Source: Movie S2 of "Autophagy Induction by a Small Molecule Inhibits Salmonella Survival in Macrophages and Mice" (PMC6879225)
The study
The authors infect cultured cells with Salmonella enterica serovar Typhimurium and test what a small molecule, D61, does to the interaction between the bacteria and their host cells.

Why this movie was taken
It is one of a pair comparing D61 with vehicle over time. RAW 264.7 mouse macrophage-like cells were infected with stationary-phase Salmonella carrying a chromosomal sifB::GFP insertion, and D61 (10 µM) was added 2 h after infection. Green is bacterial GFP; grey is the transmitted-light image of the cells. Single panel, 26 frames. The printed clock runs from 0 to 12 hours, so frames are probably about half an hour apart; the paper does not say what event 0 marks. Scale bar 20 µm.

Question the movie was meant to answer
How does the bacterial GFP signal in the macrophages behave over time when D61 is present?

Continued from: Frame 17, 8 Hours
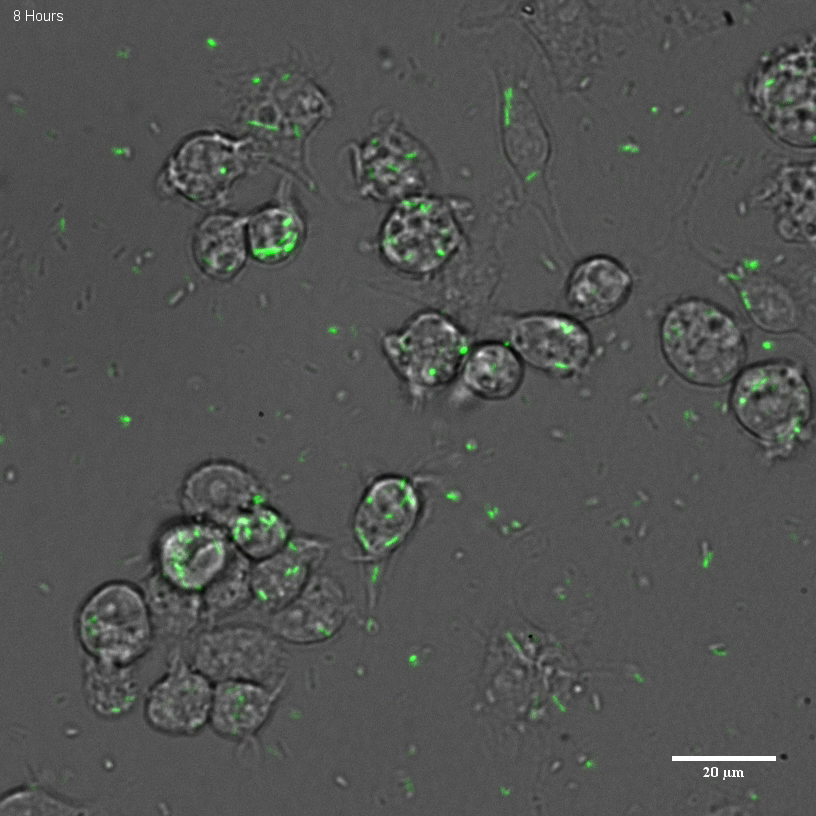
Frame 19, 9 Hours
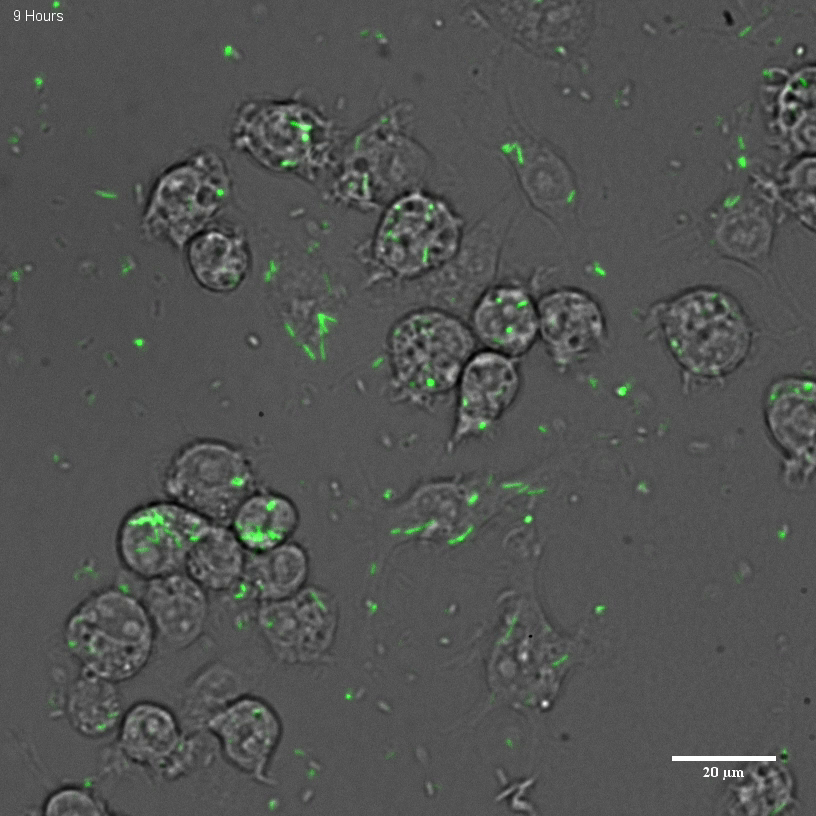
The macrophages are spreading, and their flattening again shows that dense-looking GFP can be a modest number of separate Salmonella. The compact oval host beside the large cluster spreads until its outline almost disappears, scattering about ten rods, then becomes visible again as a flat cell with processes. Its rods now line both sides, leaving the count close to before, so growth and killing are either slow or balanced.

In the upper group, the small round host with a bright peripheral band is probably the one that flattens beside its partner, leaving roughly half a dozen rods on a barely visible cell. Some look unusually long, up to about 8 µm where 2 µm is typical. Stressed Salmonella can filament in macrophages (shown for a ribosome-deficient strain, PMC12345169), but rods lying end to end would look the same.

Two hosts in the large cluster keep dense GFP, now concentrated along their edges, consistent with sustained local replication or sifB expression. In contrast, the lowest central host has enlarged to about 16 µm and filled with vacuoles, while its bacteria remain as one bright spot and faint specks. Its lasting loss fits degradation or silencing better than a passing change of focus.

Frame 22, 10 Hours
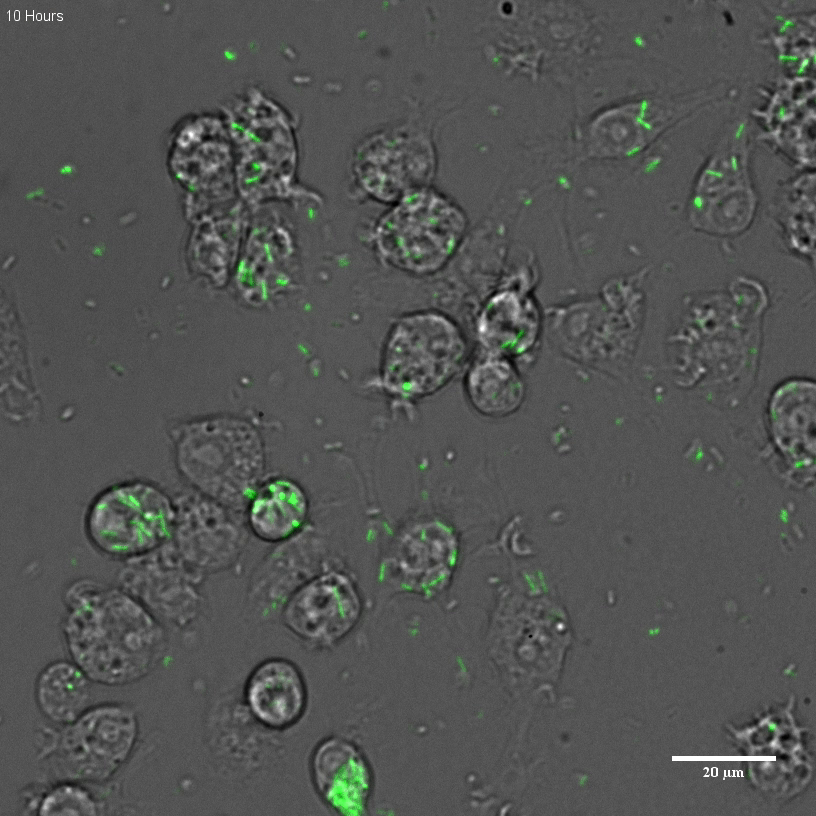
The infection is now clearly uneven. A second macrophage, entering at the lower edge, has one side packed with bright GFP beside a clear region, perhaps its nucleus, with its outline still intact. Its position makes it probably a different cell from the earlier packed host, which suggests that extensive intracellular growth with sifB expression is not unique to one macrophage. It filled out of view, so its growth rate is unknown.

The large cluster is loosening as several cells flatten. Its larger GFP-dense host now shows well over a dozen separate rods across the cell, so the edge concentration I noted was transient and the burden fits modest replication. The smaller one gathered rods toward a process, then rounded up compactly; compaction may explain its brightness.

The migrating host stretched rods down a long tail, then quickly retracted, leaving roughly ten around its rim. Its steady count beside the packed cell shows host-to-host variation, not uniform clearance.

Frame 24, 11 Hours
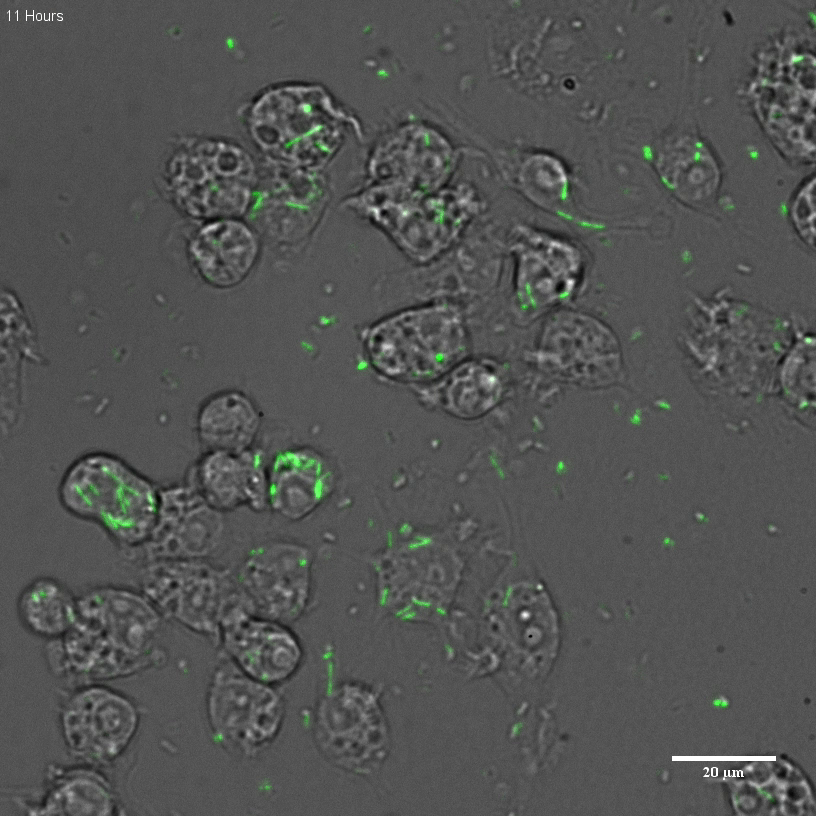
The GFP-rich macrophages now show that their burden is real, while host division and movement keep redistributing bacteria. The compact bright host in the large cluster respreads until its nucleus is visible, yet dense GFP still lines the surrounding cytoplasm. Compaction alone therefore did not cause its brightness, and local replication or strong sifB expression is more likely. The larger GFP-dense host holds its rods at the rim, then becomes elongated and slightly two-lobed, possibly an early division, though no separation is seen. Their large neighbour without clear internal GFP is replaced by two smaller cells, probably daughters, which adds hosts with little or no visible Salmonella.

The packed host has left view at the lower edge; exit is likelier than D61-driven clearance, but lysis cannot be excluded. The migrating cell flattens with roughly ten rods again, while a spindle host near the upper group drags several rods single file down its tail. Bright bacteria thus survive in many hosts without general outgrowth.

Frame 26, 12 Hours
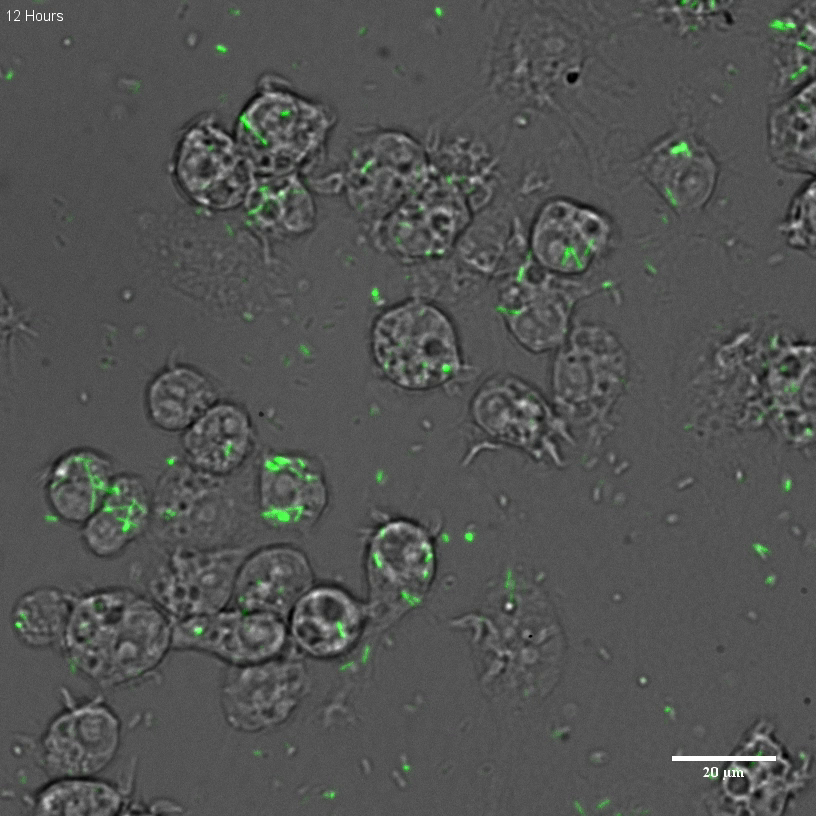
Division has now clearly split a heavily infected macrophage: the two-lobed, GFP-dense host separates into two cells, and both keep many bright rods. This supports the earlier suspicion of division. The split is roughly 40:60 and the combined signal is unchanged, so the presumed daughters both inherit a substantial burden rather than one escaping infection.

The neighbouring bright host briefly extends processes, then rounds again, its dense GFP regrouping into two masses on opposite sides of the nucleus. Its signal is now nearly three times that at 6 h and has outlasted each shape change, favouring local replication or strong sifB expression. The migrating host contracts, gathering roughly eight to ten visible rods around its rim and tail base, so its load still shows little net change. Near the upper group, an infected cell rounds up and apparently respreads without dividing, while the spindle host has probably shortened into a compact cell.

At the end, Salmonella persist in many intact hosts, some nearly emptied and a few dense. GFP-positive area is only about 1.5 times its starting value, against about tenfold in the companion vehicle movie, where many hosts are packed. This supports strong restriction with D61, though one field per condition cannot separate killing from reduced growth or expression.

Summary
RAW macrophages try to kill engulfed Salmonella, while the bacteria, as known from other work, use SPI-2 effectors such as SifB to remodel their vacuole and replicate. The sifB::GFP signal therefore combines bacterial number, promoter activity and GFP stability. At 0 h, most hosts carried a few puncta or short rods. By about 4 h, GFP-positive area had risen to about 1.5 times its starting value, suggesting modest replication or induction, although flattening and focus also changed what was visible. It then fell back by 6 h, partly because infected cells left the field, and ended near 1.5 times the start.

Host fates diverged. The migrating host beside the large cluster kept about eight to ten rods from 5 to 12 h, if its tracking is correct. At least two hosts, one in the central group and one of the early rounded pair, lost most of their GFP by about 7 h without a visible division; they enlarged, filled with vacuoles and kept faint specks. Two hosts in the large cluster became GFP-dense: one signal nearly tripled from 6 to 12 h, while the other roughly doubled from 7 to 9 h, levelled off and divided by 12 h, leaving many rods in both daughters. Packed hosts entered view at about 7 and 10 h, then left. No followed host was seen to lyse.

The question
With D61 probably present, bacterial GFP persists but barely expands: field GFP area rises about 1.5-fold over 12 h, and at most an occasional host is packed. In the companion vehicle movie, which starts with a similar GFP area, it rises about tenfold and many hosts are packed from about 4 h onward. This contrast supports the treatment assignment and strong restriction of bacterial growth or sifB expression. Restriction is incomplete, as the dense and packed hosts show.

The loss in particular hosts suggests that some bacteria are also killed. Bleaching or focus alone is unlikely, because other hosts stayed bright under the same imaging. Yet GFP cannot separate degradation from lower sifB expression, bacteria may have been shared across cell contacts, and some vehicle hosts also stay lightly loaded. Each condition is one field that cells enter and leave, so replicate counts and viable bacterial numbers are still needed.

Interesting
Host division partitions infection by chance or position. Presumed daughters inherited unequal loads at 4–5 h, but both inherited many rods by 12 h. Division could create lightly infected cells without killing. I am fairly confident of the redistribution, less so of the lineages. Tracking labelled nuclei and counting bacteria in three dimensions, with and without blocked host division, would test it.

The hosts that lost GFP became large and vacuole-filled. Vacuoles might be degradative compartments holding killed bacteria, or a general response to infection; vacuolated, GFP-poor hosts also occur with vehicle. Confidence in the fading is good, and in killing low to moderate. A constitutive second bacterial marker with a lysosomal label would separate killing from promoter shut-off.

Bacteria lengthen modestly, with a few reaching 6–8 µm by 5–9 h. Long objects also appear with vehicle, so D61 need not be the cause. Growth, delayed septation and rods lying end to end all remain possible; membrane and DNA stains would distinguish them.

Separate rods repeatedly line up in tails and shift as the migrating host changes polarity (5–9 h). Microtubule motors may carry individual vacuoles, or narrowing cytoplasm may push them. I am confident of the rearrangement but not its mechanism. Imaging LAMP1 and microtubules while applying nocodazole, compared with a myosin inhibitor, would test this.

